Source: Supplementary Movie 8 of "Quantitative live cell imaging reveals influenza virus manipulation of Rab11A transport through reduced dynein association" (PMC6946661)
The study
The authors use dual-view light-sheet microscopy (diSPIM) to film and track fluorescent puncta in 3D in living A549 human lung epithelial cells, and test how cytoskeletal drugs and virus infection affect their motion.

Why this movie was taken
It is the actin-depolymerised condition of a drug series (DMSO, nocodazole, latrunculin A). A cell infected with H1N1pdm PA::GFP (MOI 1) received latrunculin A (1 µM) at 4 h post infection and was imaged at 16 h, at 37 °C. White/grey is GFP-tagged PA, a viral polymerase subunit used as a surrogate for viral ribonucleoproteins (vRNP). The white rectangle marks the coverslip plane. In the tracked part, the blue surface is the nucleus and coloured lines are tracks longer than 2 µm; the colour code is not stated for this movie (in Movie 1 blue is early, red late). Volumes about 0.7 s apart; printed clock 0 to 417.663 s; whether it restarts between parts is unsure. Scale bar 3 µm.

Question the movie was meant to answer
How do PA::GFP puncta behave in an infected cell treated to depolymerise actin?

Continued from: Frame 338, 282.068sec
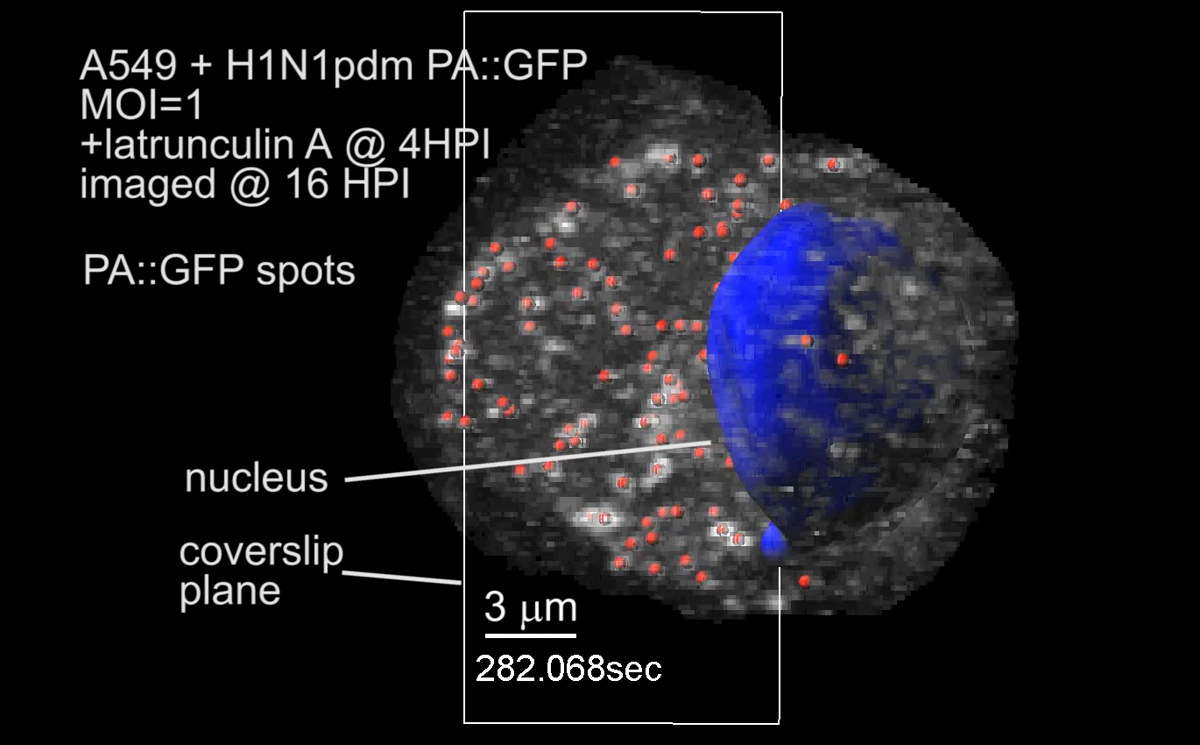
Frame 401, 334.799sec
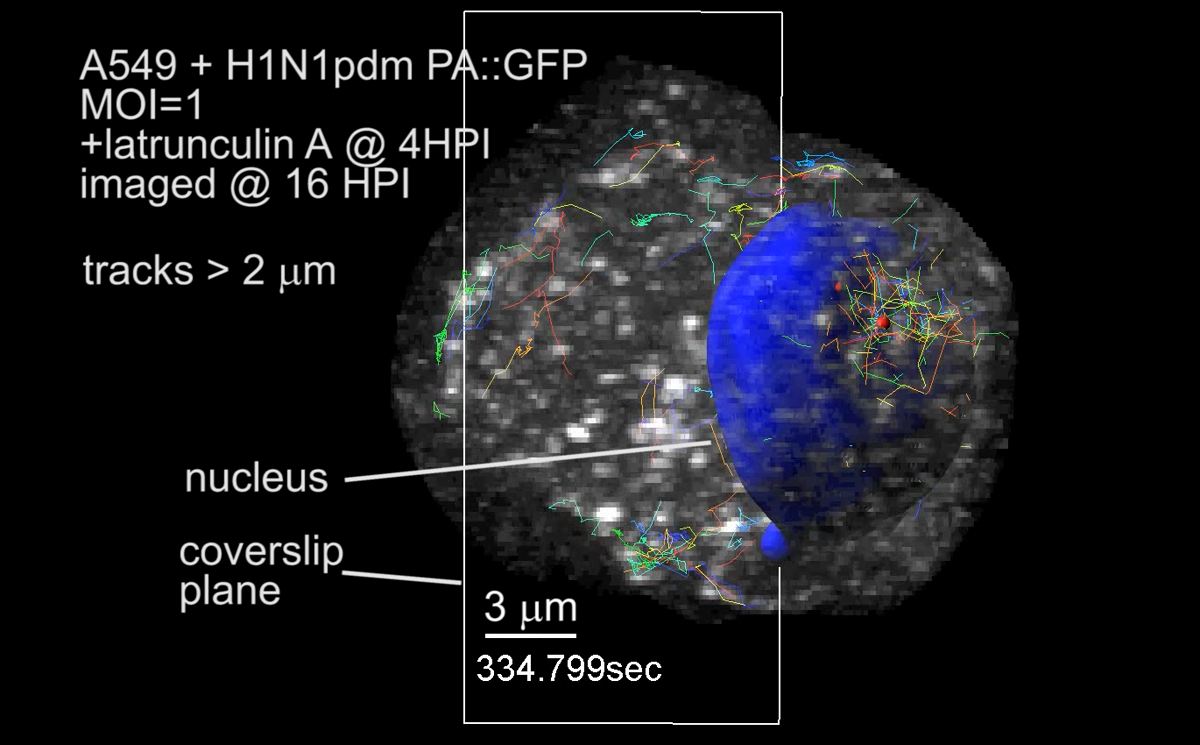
With actin filaments presumably depleted, some vRNP-bearing carriers still make directed runs of micrometres. Tracks are drawn from 302 s, all at once and for the whole recording, so the moving markers show which carriers travel now. One advances inward from the upper margin by about 2.8 µm in 3.4 s (306–310 s). Another waits beside a bright body on that margin until 316 s, then covers about 2.9 µm in 4 s. A pause followed by a run at 0.7–0.8 µm/s fits a tethered carrier engaging a microtubule motor; in other work vRNPs moved along microtubules intermittently and both ways, mostly at 0.75–2 µm/s (PMC3120830). The markers sit on fairly late-coded tracks, as the early-to-late code of Movie 1 predicts. By that code, tracks sharing a 3 µm stretch at the far edge date from early and middle parts of the recording, suggesting a reused path.

Retention near the nucleus proves reversible. The bright body that stayed within about 0.3 µm of one place for nearly five minutes fades from about 288 s and is gone by about 297 s, while the cluster above it remains. It may have dispersed as small vesicles or moved in depth; no departures are resolved. Loss of contrast is not the cause, since neighbouring bodies stay bright. The dense, angular tangle over the nucleus is less convincing, since few spots were marked there; mislinked faint signal could produce it.

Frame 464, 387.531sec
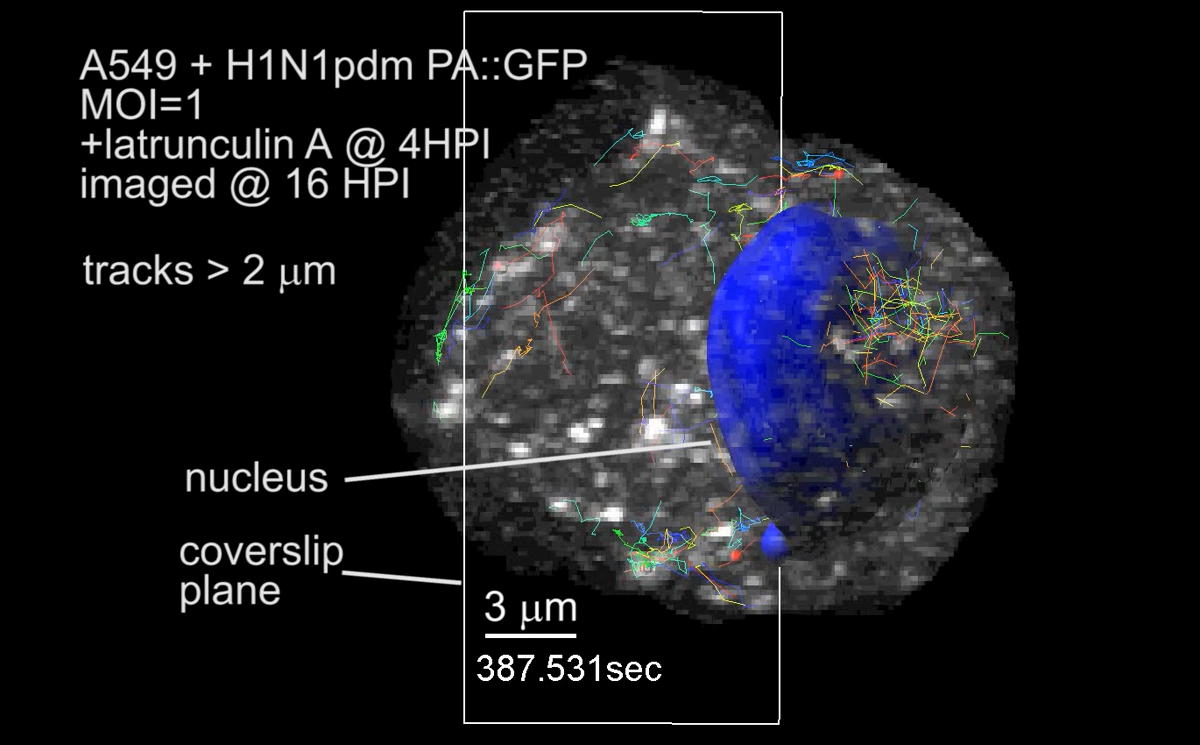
Long-range vRNP transport still works with actin filaments presumably depleted and runs in more than one direction, but few carriers use it at once: usually none to three markers sit on long tracks outside the nucleus, among dozens of PA::GFP puncta. One carrier comes inward from the far edge, about 1.3 µm in roughly 2 s, then stays within about 0.5 µm from 344 to 361 s, as if its motor stalled, detached or met a tether. A separate track then begins about 3 µm farther inward at 362 s and heads outward, covering 2.4 µm in about 2 s and stopping less than 1 µm from the first carrier's site until 368 s. Two more carriers follow near-parallel paths toward the perinuclear cluster at 344–348 s, one covering about 2.4 µm at 0.7 µm/s. Opposed runs at roughly 0.5–1.4 µm/s, ending in pauses, fit microtubule motors, but microtubules are not labelled.

Collections of vRNPs also re-form: a compact body is back on the upper margin by 378 s, and another brightens at the far edge by 387 s, nearly 2 µm along the edge from the earlier one, while the perinuclear cluster tightens in place. Markers scattered over the nuclear tangle show no clear progression, so mislinking there remains likely.

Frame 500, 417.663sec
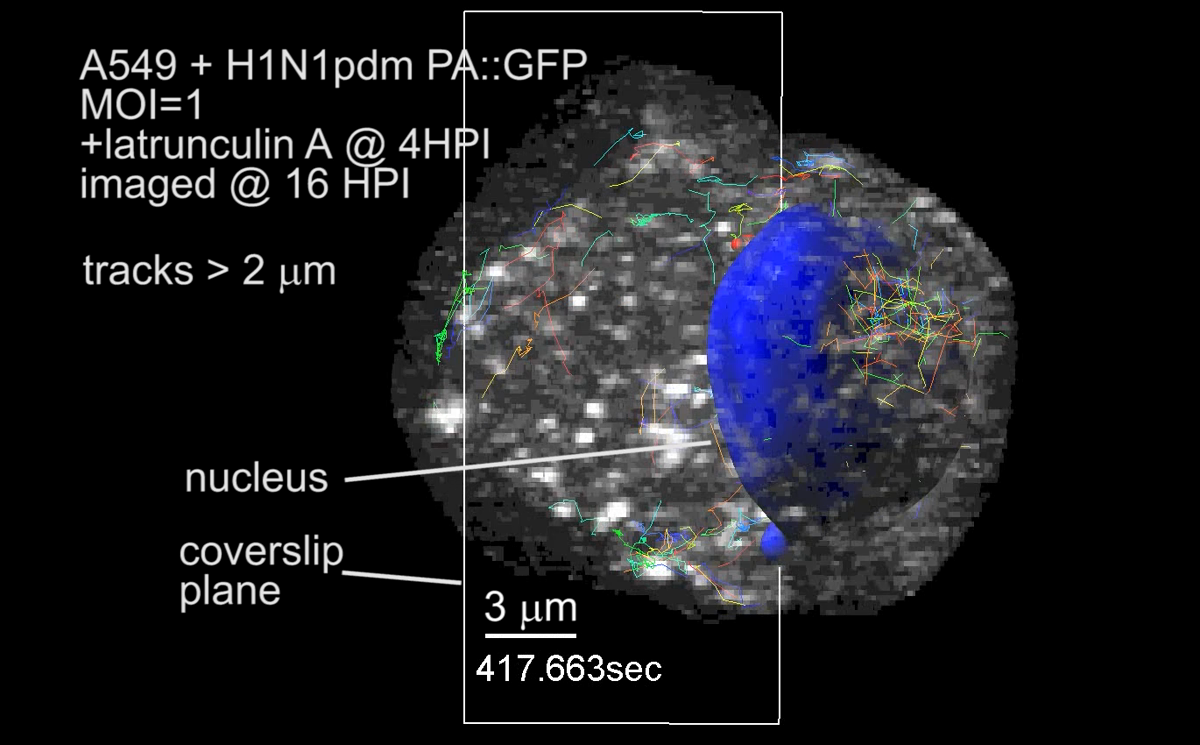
With actin filaments presumably depleted, a vRNP-bearing carrier probably makes an outward run between two pauses. Its marker drifts only about 0.6 µm at the inner end of a straight path in the mid-cytoplasm from 391 to 394 s, then covers about 2.4 µm in 2.5 s, close to 1 µm/s, and lingers within about 0.3 µm of a branch point until 399 s. A marker nearer the far edge at about 403 s belongs to another track: it moves away from that edge, passes the same branch point and continues toward the upper margin, nearly 3 µm by 407 s. Carriers thus cross one junction in different directions, perhaps where microtubules meet, though none is labelled. A neighbour shifts only about 0.6 µm between 389 and 393 s, so motion still differs between carriers.

The upper-margin body stays bright until about 410 s, then fades and spreads, whereas the far-edge body fragments and is compact again by 417 s; the perinuclear cluster loosens and regathers in place. These sites probably tether vesicles reversibly. The last volume has slightly harsher contrast, so its brighter puncta need not contain more PA.

Up to five markers appear over the nucleus at about 403 s and only one remains in the next volume, again suggesting mislinking. Intact actin is thus apparently not essential for runs or clustering, but this cell alone cannot show altered speed or frequency.

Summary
Late in influenza infection, the nucleus makes vRNPs that are exported and, from other work, carried on Rab11A membranes by microtubule motors, with possible help from actin near the cortex. After 12 h in latrunculin A, this rounded cell, its nucleus at one pole, already held PA::GFP puncta throughout its cytoplasm at 0 s, so the drug had not blocked their export or spread. From 0 to 121 s, small puncta reshuffled around longer-lasting bodies, while material beside the nucleus repeatedly formed a beaded strand about 4 µm long, first by 13 s. From 121 to 280 s, collections at the upper margin and far edge repeatedly formed and dispersed, whereas bright bodies near the nucleus persisted. The most stable of these then faded away between about 288 and 297 s. Spot detection marked roughly eighty to a hundred and twenty puncta per volume, without steady decline. Tracks were drawn from 302 s; markers on them made runs of about 1.3–3 µm at roughly 0.5–1.4 µm/s, inward, outward and along the margin, between pauses. Collections at the far edge formed again from about 387 s.

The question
The movie answers partly. In this treated cell, PA::GFP puncta remain mobile: most rearrange locally, some cluster reversibly, and a few make micrometre-long runs. The frames at 0, 121 and 280 s show persistent sites with changing contents; the markers at 306–320, 342–365 and 391–407 s best support runs. Their speeds and reversals resemble those of vRNPs on microtubules in other cells (PMC3120830), so intact actin seems unnecessary for some long-range transport, but microtubules are unlabelled and actin loss is not confirmed. Retention is also strong. After 10 s, about 47% of the brightest puncta positions here recurred beyond chance, against about 20% in the study's DMSO cell and 35% in its nocodazole cell. These are single cells seen at different depths and scales, so that contrast cannot be assigned to the drug. Tracks over the nucleus are probably mislinked and should not count as transport.

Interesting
First, peripheral collections of vRNPs disperse and re-form at the same margins, at the far edge within about 2 µm of the earlier site (121–417 s). Carriers may pause at microtubule ends or membrane contacts. Recurrence is fairly sure, the mechanism is not; label microtubules, Rab11A and endoplasmic reticulum, then compare with DMSO.

Second, a bright body beside the nucleus stayed within about 0.3 µm for nearly five minutes, then vanished in about 10 s, while the cluster above it went on changing shape. They could be a Rab11A reservoir near the microtubule-organizing centre, or the liquid vRNP inclusions described near endoplasmic reticulum exit sites (PMC6456594). I am fairly sure of the persistence and loss, and unsure of the identity or whether the body moved in depth. Pericentrin, Rab11A and endoplasmic reticulum labels, with photobleaching to measure exchange, would help.

Third, the strand of 0–121 s breaks into beads and rejoins along the same 4 µm path, as vesicles on a shared track or a beaded tubule might. Confidence is low because depth overlap and later covering by the nuclear surface limit the view. Faster imaging with a membrane marker, followed by correlative electron microscopy, could separate these.

